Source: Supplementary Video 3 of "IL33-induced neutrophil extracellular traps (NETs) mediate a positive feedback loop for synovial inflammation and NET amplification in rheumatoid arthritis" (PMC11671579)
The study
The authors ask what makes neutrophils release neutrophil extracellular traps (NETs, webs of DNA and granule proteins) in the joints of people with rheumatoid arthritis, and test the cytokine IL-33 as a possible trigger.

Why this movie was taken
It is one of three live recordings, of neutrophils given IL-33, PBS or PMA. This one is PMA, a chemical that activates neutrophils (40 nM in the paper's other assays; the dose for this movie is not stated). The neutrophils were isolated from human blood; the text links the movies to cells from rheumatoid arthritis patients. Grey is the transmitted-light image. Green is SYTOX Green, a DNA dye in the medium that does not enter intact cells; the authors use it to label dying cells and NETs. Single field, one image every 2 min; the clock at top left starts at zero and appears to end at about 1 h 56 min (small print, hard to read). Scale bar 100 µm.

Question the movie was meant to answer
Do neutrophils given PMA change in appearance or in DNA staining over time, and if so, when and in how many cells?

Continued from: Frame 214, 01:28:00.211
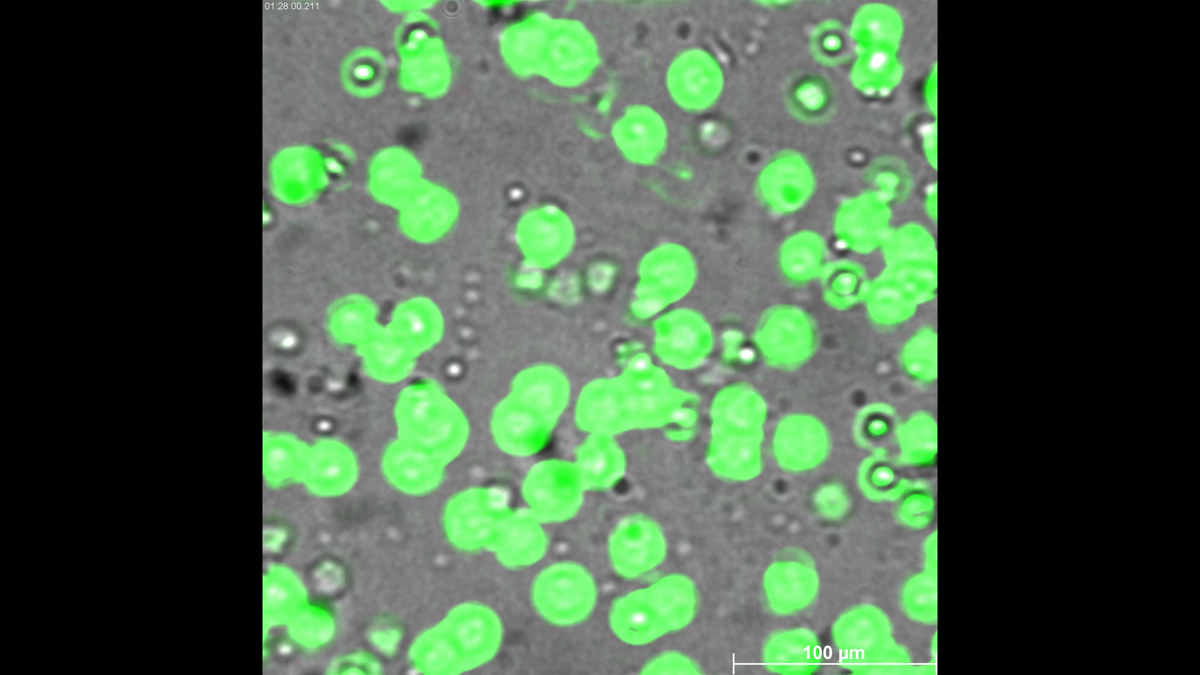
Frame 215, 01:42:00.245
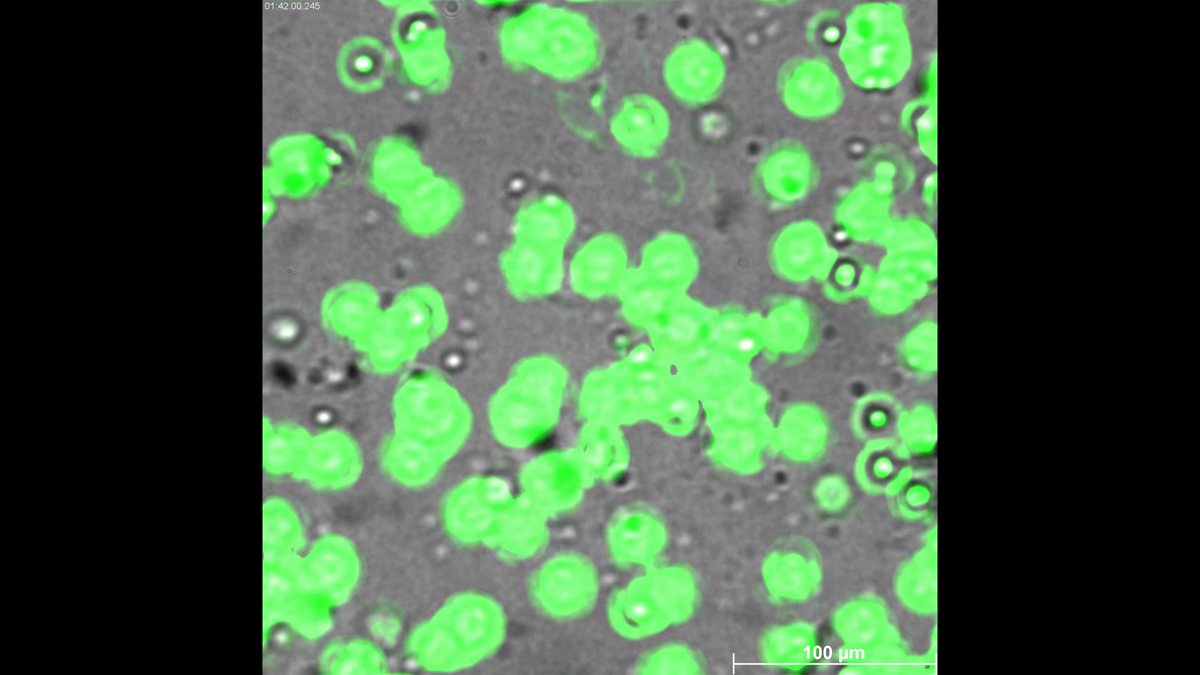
The PMA-treated neutrophils are running out of cells left to convert. About eight to ten more have become swollen chromatin clouds by 102 min, 14 min after the last image, against ten in the previous 6, and the stained area grows at about half its earlier rate. The wave is slowing as the intact pool shrinks, although the conversions themselves fell in an interval without images. At least two of the three dim mid-field cells were late rather than resistant: discs of nearly 30 µm now occupy their places, and the third is no longer separable. A haloed cell at the upper right and pale ones at the lower left also convert.

In the crowded centre, weakly stained cells have ruptured between older discs, leaving a nearly continuous DNA-positive mass over 100 µm across with only small gaps. Swollen chromatin probably abuts or intermingles there, though overlap and saturation would look similar.

Several older discs gain a faint fringe about 1 µm deep, suggesting slow outward spread or a focus shift, but no clear strands. A minority stays different: the haloed cell at the upper left keeps a refractile centre, but its SYTOX ring has widened by several micrometres, so expansion or defocus is possible and a condensed nucleus cannot be inferred. A few small cells remain nearly dark.

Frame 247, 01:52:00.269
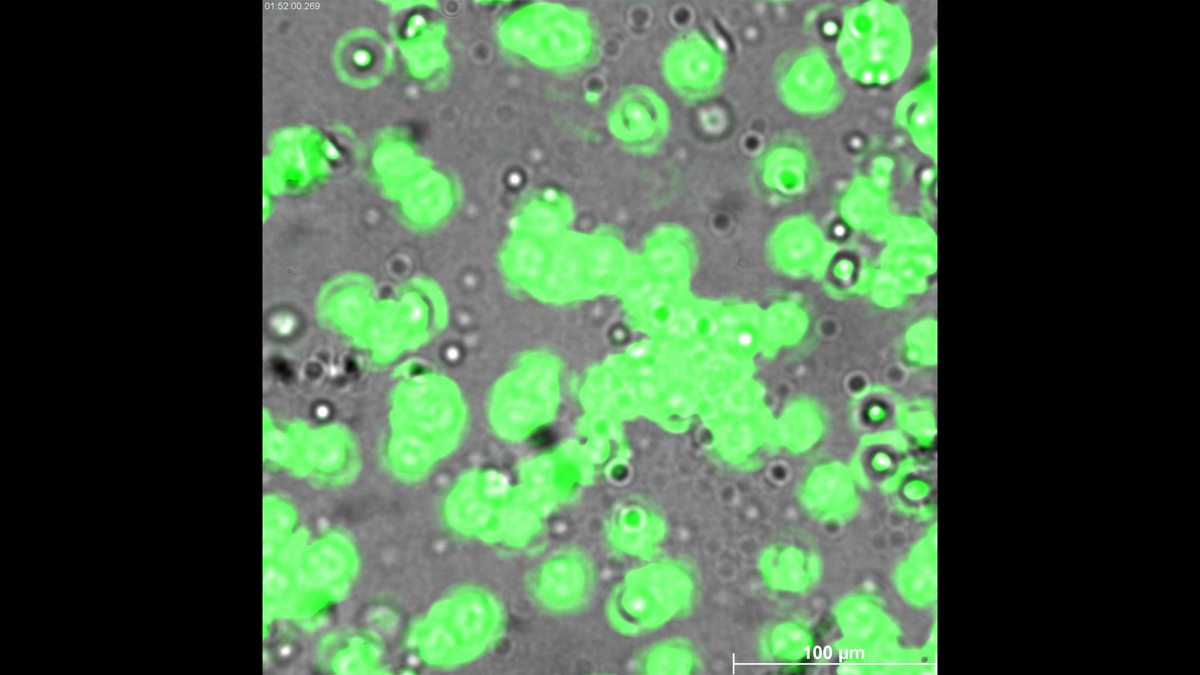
The PMA-treated neutrophils have nearly exhausted their convertible pool: only one cell clearly becomes a new chromatin cloud in these 10 min. It sits at the lower right, weakly stained and about 17 µm wide through 1:48; it brightens and begins to swell by 1:50, then reaches nearly 30 µm by 1:52. A long, compact, leaky stage therefore still allowed late chromatin release.

Existing clouds are now joining. Two discs beside the central mass close the gap between them by 1:46, leaving a smooth, unnotched lower border, and the last hole in the mass closes too. This favours swollen chromatin spreading into contact, though saturated glow could help fill such narrow gaps.

Older isolated clouds change in profile: the brightest core shrinks, by up to about 4 µm, while the faint edge holds or widens by about 2 µm. DNA thinning outward would do this, but so would a focus shift. The haloed cell at the upper left changes in the same direction, its SYTOX ring widening to roughly 27 µm around an unchanged refractile centre. Either its chromatin is spreading too or the ring is defocus, so it is not good evidence for death without chromatin expansion.

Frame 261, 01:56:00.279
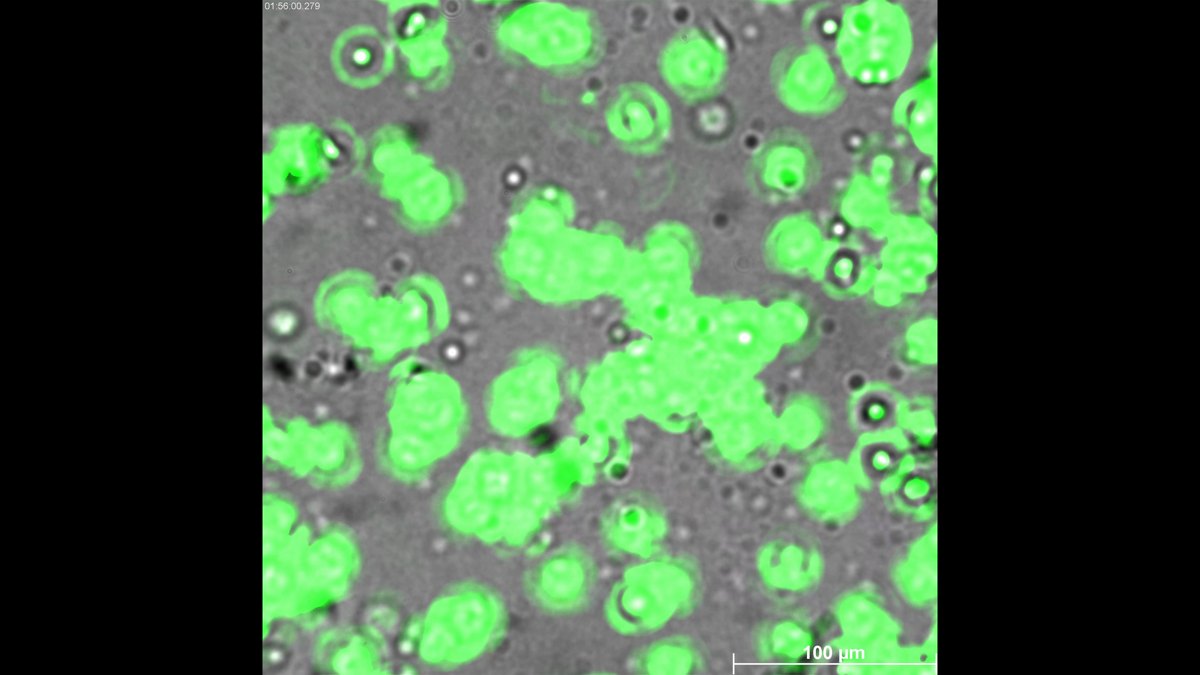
One of the last compact PMA-treated neutrophils appears to release its chromatin as the movie ends. At 1:52 a small refractile body sits in a notch between two joined clouds at the lower left. By 1:54 it has lost its bright outline, DNA signal covers it, and a pale, thin-walled dome bulges above. By 1:56 stained DNA fills the notch and the dome is gone. The dome is probably membrane swelling ahead of the chromatin, which then spread into it, although spill from the neighbouring clouds could also fill the gap.

Elsewhere no cloud breaks up or sends out clear strands. Some isolated clouds keep dimming at the core while their faint fringe holds or widens, which fits slow outward spread or a focus shift. The haloed cell at the upper left ends with a refractile centre inside a SYTOX ring about 28 µm wide, so whether its chromatin expanded stays open.

Over about two hours most cells here converted, chiefly after 58 min and at individual times. PBS-treated cells in the companion movie stay mostly unstained to 116 min and form no such field of clouds, which supports PMA as the cause. The swelling fits NETosis, but SYTOX alone cannot confirm it.

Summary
PMA activates protein kinase C directly. In other work, the resulting oxidants and granule proteases loosen neutrophil chromatin, and its swelling breaks the nuclear envelope and plasma membrane (PMC6138659). Here the neutrophils began spread, ruffled and almost free of SYTOX signal. Two cells were stained within the first minutes, probably damaged beforehand. Between about 10 and 28 min most neutrophils drew in their margins and became compact and refractile, before most leaked. By 42–44 min many had turned wider and pale, and about 15–20 of 100 carried central DNA signal inside a pale rim.

The main response followed. Some cells leaked dye slowly; others flipped within 2–4 min into smooth DNA clouds that outgrew the original cell, reaching about 27–30 µm. Clouds numbered fewer than 10 at 58 min, nearly 30 at 72 and roughly 55 at 88, then conversions slowed as few unconverted cells remained. By 116 min neighbouring clouds had joined into large masses. Some isolated clouds had dimmed at the core while their faint fringe held or widened. The sequence fits decondensed chromatin escaping a failed membrane, but the internal steps were not visible.

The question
Yes: both appearance and DNA staining change. Rounding comes first, clear by 16–20 min. Apart from two early cells, strong staining was rare through 28 min; 15–20 cells were stained at 44 min and about 40 at 54 min. Swollen clouds dominate by 88 min, and most cells have converted by 116 min. The frames at 0, 20, 44, 72, 88 and 116 min show this. The clock skips 28–42, 58–72 and 88–102 min, so events inside those gaps cannot be timed; exact late counts are limited by merging and saturation. In the PBS movie, spread cells do not become compact and refractile by 28 min, only about three or four stained cells or bodies are seen at 116 min, and there is no wave of clouds, so the change is attributable to PMA, within one field per condition. For mechanism the answer is partial: SYTOX Green shows accessible DNA and swelling favours NETosis, but other lysis remains possible.

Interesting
1. Cells round up well before they leak, then many widen and turn pale, and only later release DNA. Rounding is certain and absent at the same times in the PBS movie; that it reflects loss of the actin cortex, as elastase causes in other work (PMC4471680), is a guess. Test with a live actin label and a DNA dye that enters intact cells, with and without an elastase inhibitor.

2. Most clouds slow near 27–30 µm and keep smooth edges, so residual membrane, cytoskeleton or chromatin crosslinks may restrain them. Swelling is moderately certain; restraint is a guess, and the widening fringe hints that it is incomplete. Saturation and focus may distort sizes. Test with unsaturated imaging, z-stacks, membrane and actin labels, and DNase or gentle flow.

3. Cells under the same stimulus convert over more than an hour apart, some beside unresponsive neighbours. This suggests individual thresholds, perhaps set by age or oxidase activity, more than simple contact-driven spread. Of the two cells leaky from the start, one slowly swelled into a cloud and the other became a haloed cell whose chromatin state cannot be read, so early damage does not clearly block swelling. Asynchrony is certain, its cause is not. Test by tracking oxidants in single cells, with spatial statistics and sparse plating.

